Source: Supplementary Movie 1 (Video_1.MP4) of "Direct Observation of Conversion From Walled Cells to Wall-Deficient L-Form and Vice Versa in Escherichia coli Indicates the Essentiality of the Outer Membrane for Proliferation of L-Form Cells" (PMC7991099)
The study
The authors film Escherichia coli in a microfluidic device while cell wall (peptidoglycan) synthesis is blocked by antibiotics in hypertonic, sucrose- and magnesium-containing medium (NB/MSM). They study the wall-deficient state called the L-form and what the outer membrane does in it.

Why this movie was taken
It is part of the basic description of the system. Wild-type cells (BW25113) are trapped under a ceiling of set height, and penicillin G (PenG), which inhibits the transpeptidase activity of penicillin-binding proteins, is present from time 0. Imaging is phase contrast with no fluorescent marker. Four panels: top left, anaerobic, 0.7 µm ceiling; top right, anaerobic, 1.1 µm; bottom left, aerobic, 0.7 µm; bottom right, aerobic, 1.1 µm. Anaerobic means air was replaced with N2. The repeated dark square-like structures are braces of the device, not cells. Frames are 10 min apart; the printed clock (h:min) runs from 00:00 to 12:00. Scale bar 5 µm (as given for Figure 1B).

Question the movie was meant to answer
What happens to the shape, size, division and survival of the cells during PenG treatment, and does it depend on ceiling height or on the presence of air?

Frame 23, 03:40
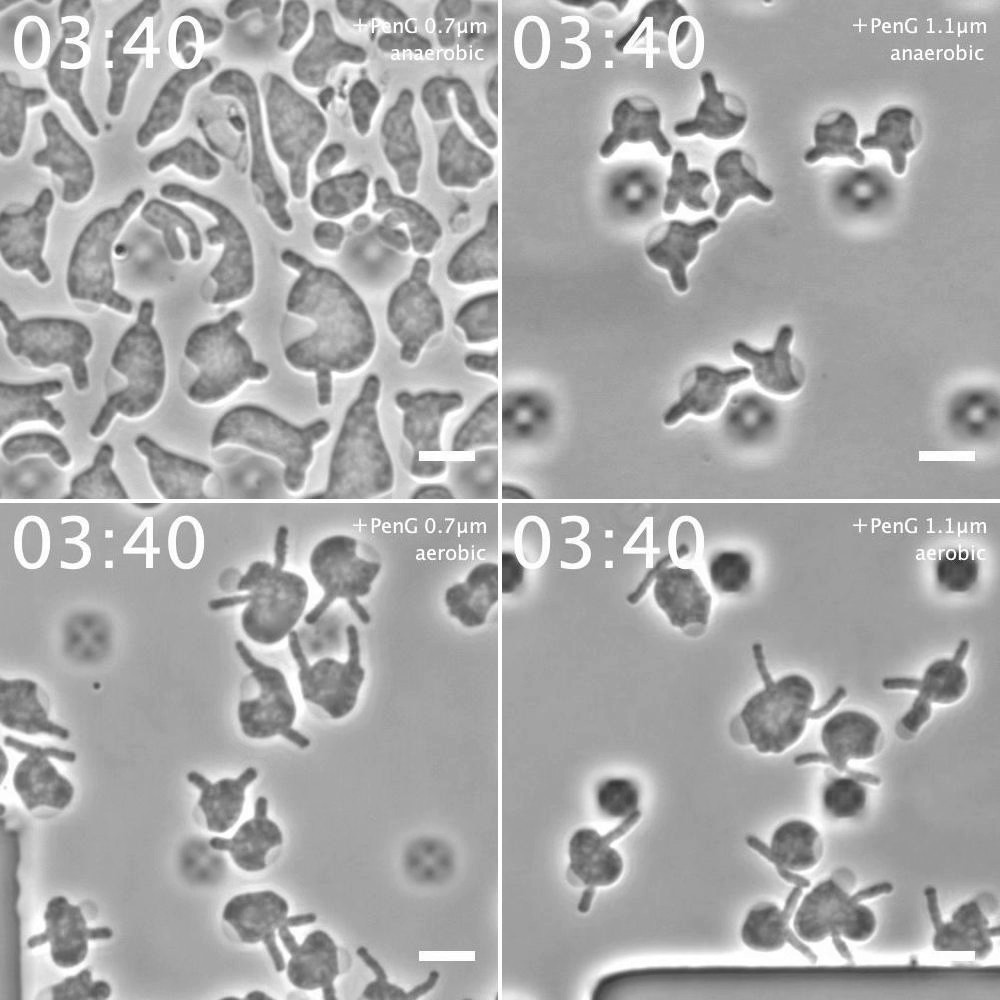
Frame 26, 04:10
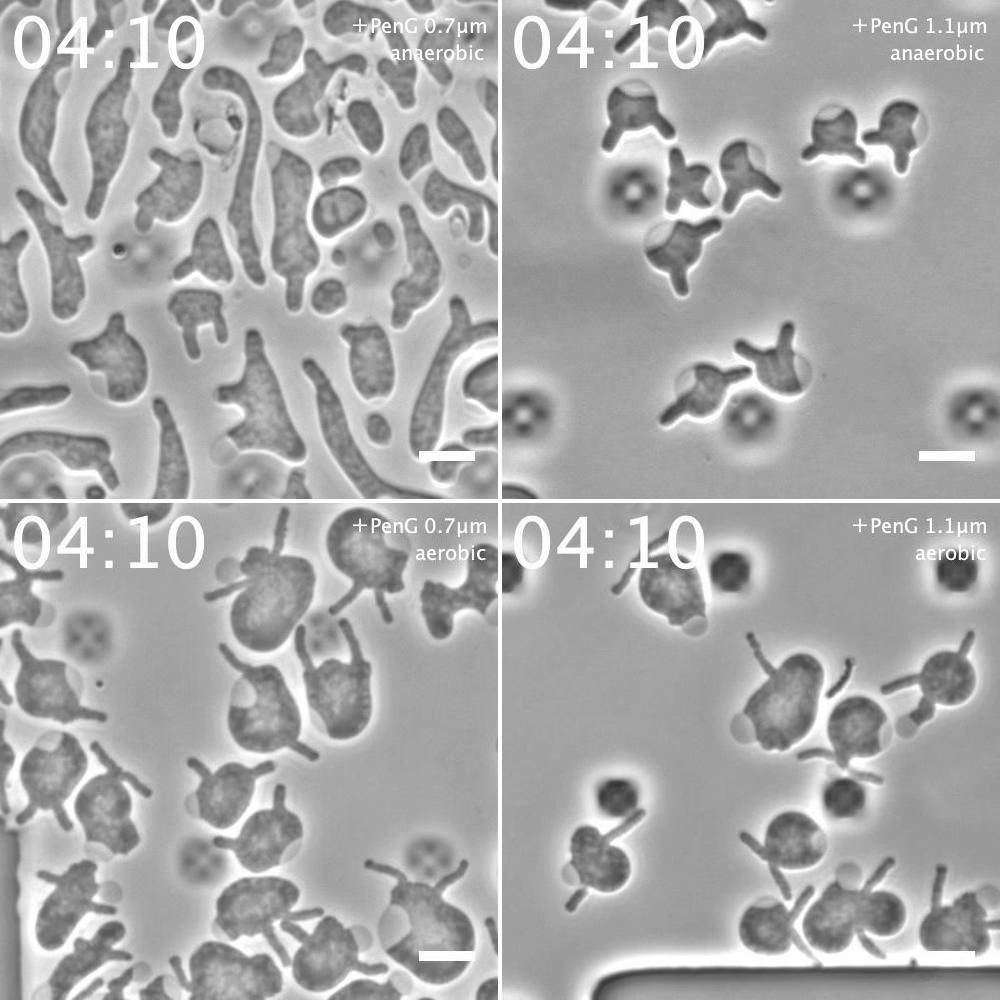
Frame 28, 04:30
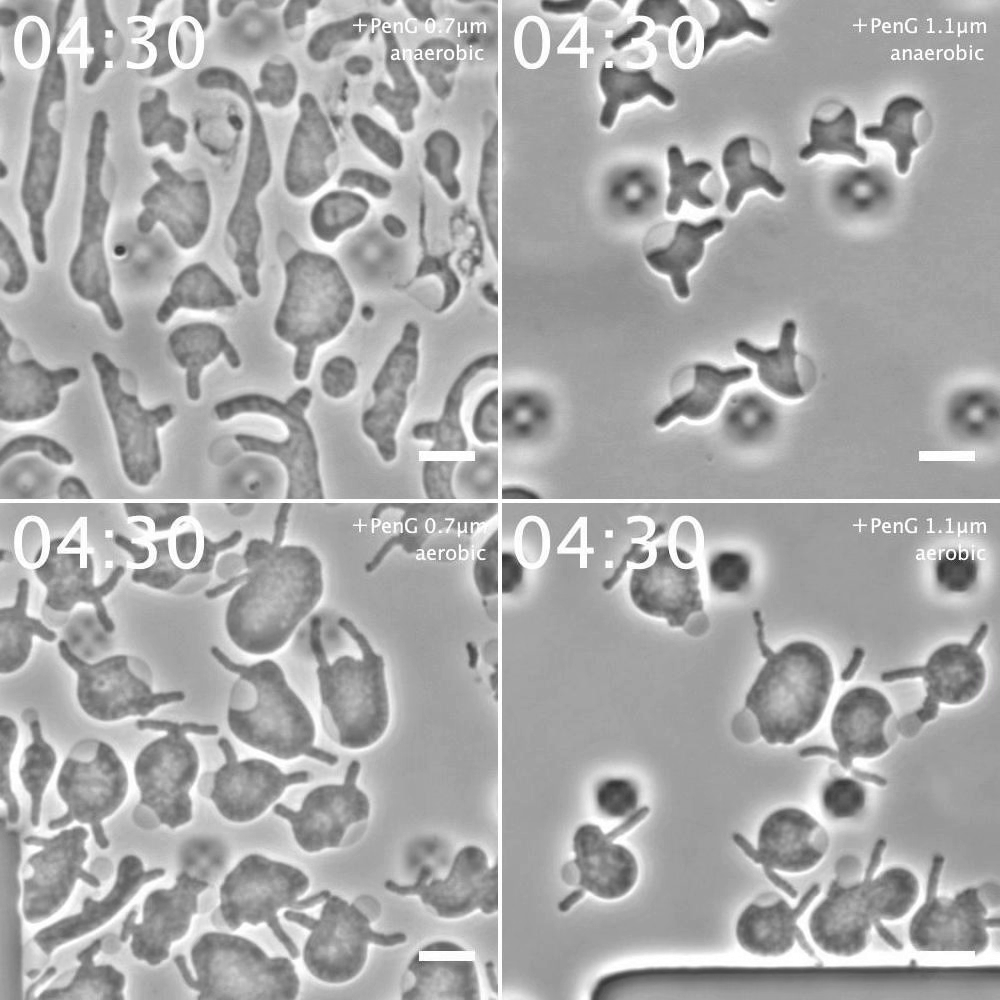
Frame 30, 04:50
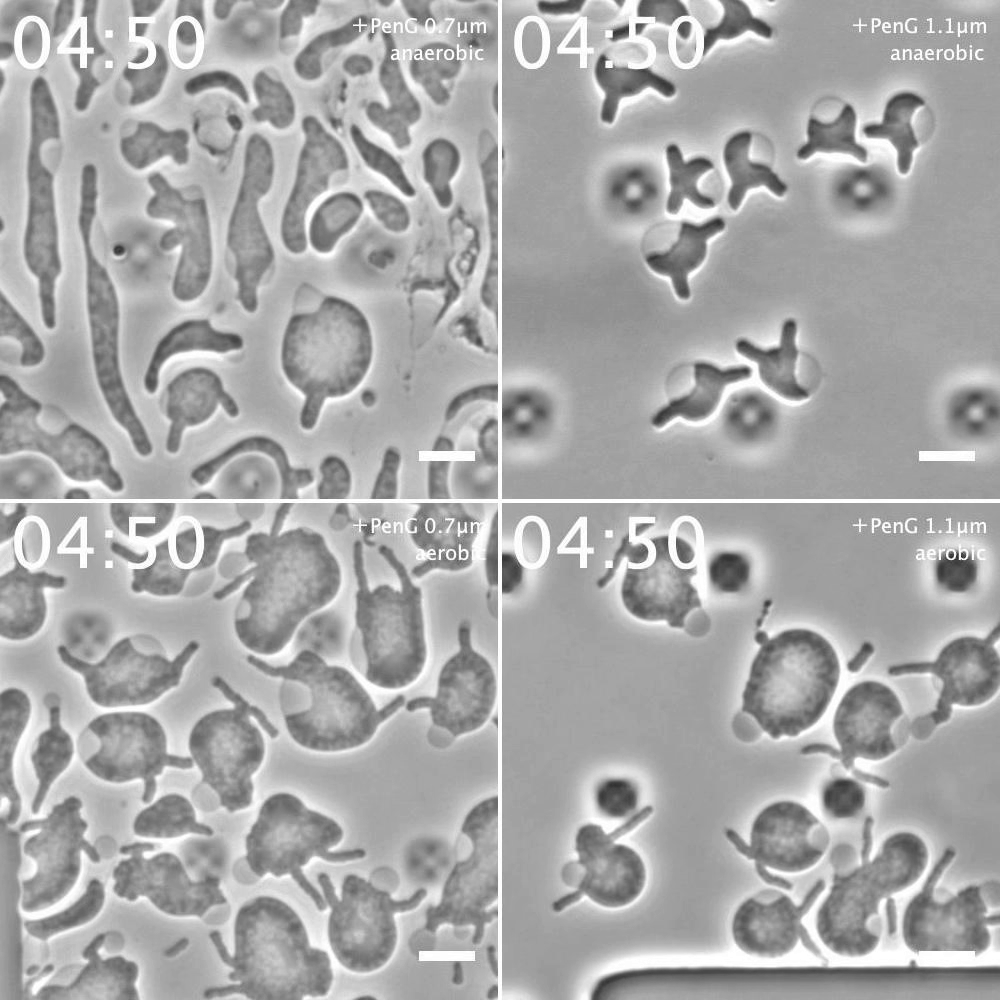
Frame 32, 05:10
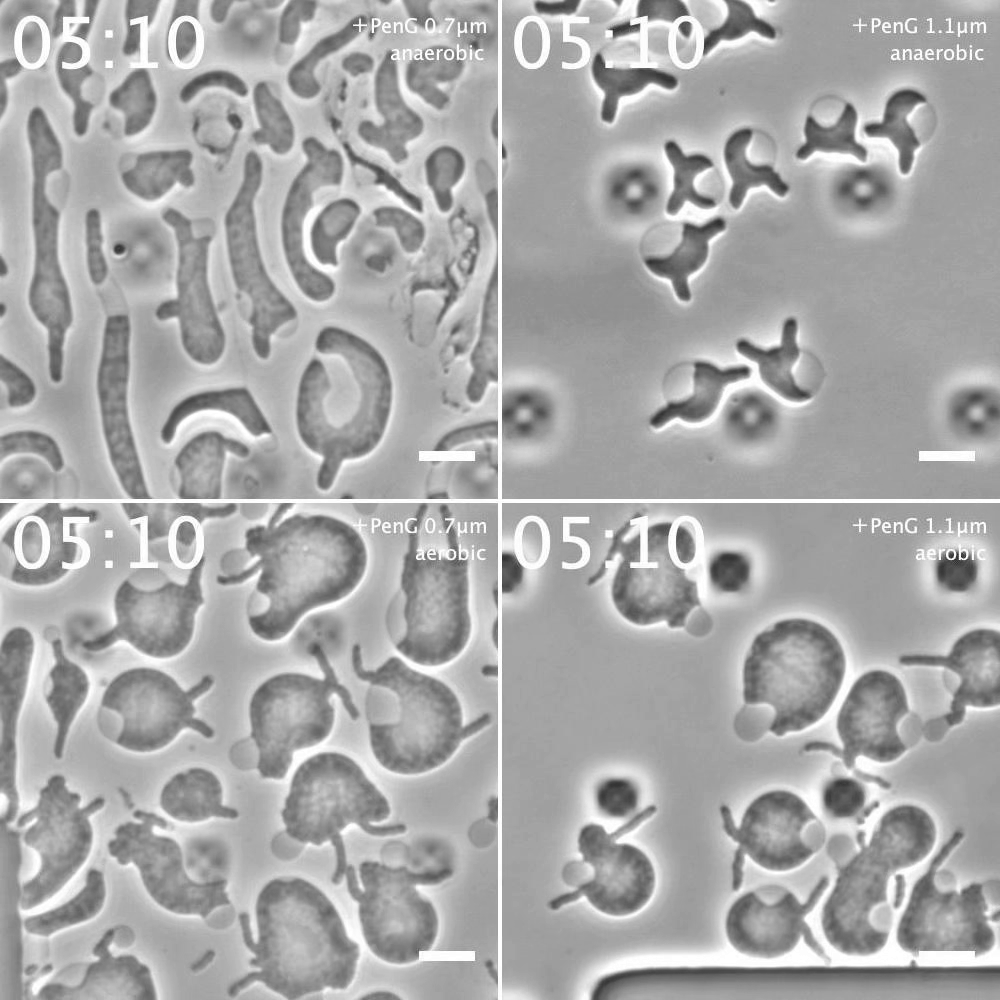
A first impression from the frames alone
Outer envelope keeps expanding for hours around an almost static cytoplasm. Seen: pale caps become round blebs that widen steadily, from about 3.4 µm at 04:30 to 5–6 µm at the end. The dense body gains little area, turns from bulge to crescent, and no followed cell is lost. Known: envelope synthesis normally scales with biomass. Inference: either new lipid and lipopolysaccharide are still added, or membrane is redistributed while osmolytes trapped in the periplasm draw in fluid. A cell that enlarges one compartment almost alone is unusual and could separate outer-membrane synthesis from growth.

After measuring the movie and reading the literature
Outer envelope doubles around a nearly stalled cytoplasm
In five of five measured E. coli cells held under a 1.1 µm ceiling with penicillin and no air, the outer envelope roughly doubled in area over seven and a half hours as a clear blister grew, while the dense cell body gained only 4–27%.

What cannot be tested here comes first. There is no membrane or LPS label, no thickness measurement, and no LpxC block at 1.1 µm, so the cause is inferred; only the change in areas is seen.

Under the 1.1 µm ceiling without air, wall-blocked cells first swell as a whole. At roughly 04:30 the front of the dense body stops advancing and retreats (one ray per cell, by eye) and the body darkens in 5 of 5 measured cells. After that a clear blister, bounded by a thin ring read as the outer membrane, does most of the growing.

In 5 of 5 measured cells, of 7 labelled, from 04:30 to 12:00, blisters grew from 3–6 to 24–31 µm² and the whole outline x1.9–2.3, while the dense body gained 4–27%. Modelled as a disc 1.1 µm thick, outer-membrane area rose x1.6–1.9. Against a simple reading: two bodies gained 19% and 27%, one dipped 3–5%, expansion slows after about 05:30, and two cells nearly plateau along their ray.

One cell in the one same-condition replicate agrees late: dense body 31.0→31.6 µm², blister 48→77 µm² from frame 46 to 73. Its body had still grown between frames 22 and 46, so its stall may be later. Cefsulodin looks similar and fosfomycin weak; ΔompA cytoplasm keeps spreading.

Net addition of outer-membrane material is the best account, about 65%. Moving membrane from the polar arms is unlikely to suffice, as the arms are small and mostly persist. Volume transfer from the cytoplasm is disfavoured by its net rise in area, but thickness is unmeasured. Whether the material is new LPS, new phospholipid or lipid passed from the inner membrane is open, as is the force that fills the blister. The CHIR-090 movie, at 0.7 µm, does not decide it.

The paper reports the outcome, 'a vast periplasmic space', and shows these cells in Figure 1B and the replicate in Figure 2B. Its cytoplasm-versus-whole measurements are at 0.7 µm to 4.5 h, near-synchronous in high Mg2+ and uncoordinated in low Mg2+; Table S2 stops at 3 h. Outer membrane outpacing inner membrane in penicillin is stated for Deinococcus grandis. What remains new is a measured E. coli time course in high Mg2+: a new case of a known kind.

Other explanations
1. Redistribution of existing outer membrane, constant total area: 14%. For: some arms shorten and leave faint empty rings at their tips. Against: the outline including arms still doubles in 5 of 5, so a hidden reservoir nearly as large as the visible envelope would be needed.
2. Cytoplasm gives up the volume that the bleb gains: 12% as main cause, likelier as a contributor near 04:30. For: body front retreats and body darkens then, and B's area dips 3–5%. Against: net dense area rises in 5 of 5 while blebs gain 21–26 µm². Cell thickness is unmeasured, so not excluded.
3. Optical or geometric artefact (focus, halo, ceiling sinking): 6%. For: halo biases the dense edge, and the darkening could partly be focus. Against: ring tracked continuously; flattening should spread both compartments.
4. Passive swelling of dying cells alone: 3%. The paper saw no shape change or division of these WT cells after PenG removal, so viability is open; passive swelling does not supply membrane.

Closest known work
Nearest opened besides the source: PMC6642908, Deinococcus grandis spheroplasts in penicillin; states that amount and speed of outer-membrane synthesis exceed those of the plasma membrane, giving a large periplasm. Same: outer membrane outpaces inner. Differs: organism without LPS, lysozyme start, Ca2+ medium.
PMC7582836 (opened): review repeating this for D. grandis with Ca2+.
PMC7991099 (source, opened): same cells, reports the vast periplasm and proposes uncoordinated membrane synthesis in low Mg2+.
PMC7264237 (abstract only): vacuoles inside enlarged Lelliottia spheroplasts.
PMC13074047 (abstract only): envelopes of stable E. coli L-forms.
Left as new: the measured E. coli time course in high Mg2+ at 1.1 µm. Seven searches, open PMC only.

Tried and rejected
Automatic ring fit failed for C, F and early A. The first bleb mask included halo slivers (B, G) and pale cytoplasm (A); corrected in a check. Frames before 28 not used for ratios (threshold dependence). C and D not measured. Replicate frames 25–40 not segmented because the body centre is too pale, so its switch time is unknown. CHIR-090 movie viewed as an LPS-block test: 0.7 µm, cells lyse or change shape, undecided. Claim of a near-synchronous switch dropped as a headline: timing was read by eye from one ray per cell, never tested statistically, and a shared focus or medium change would look alike. My earlier statement that dense area fell by at most 3% was corrected to 3–5% in B.

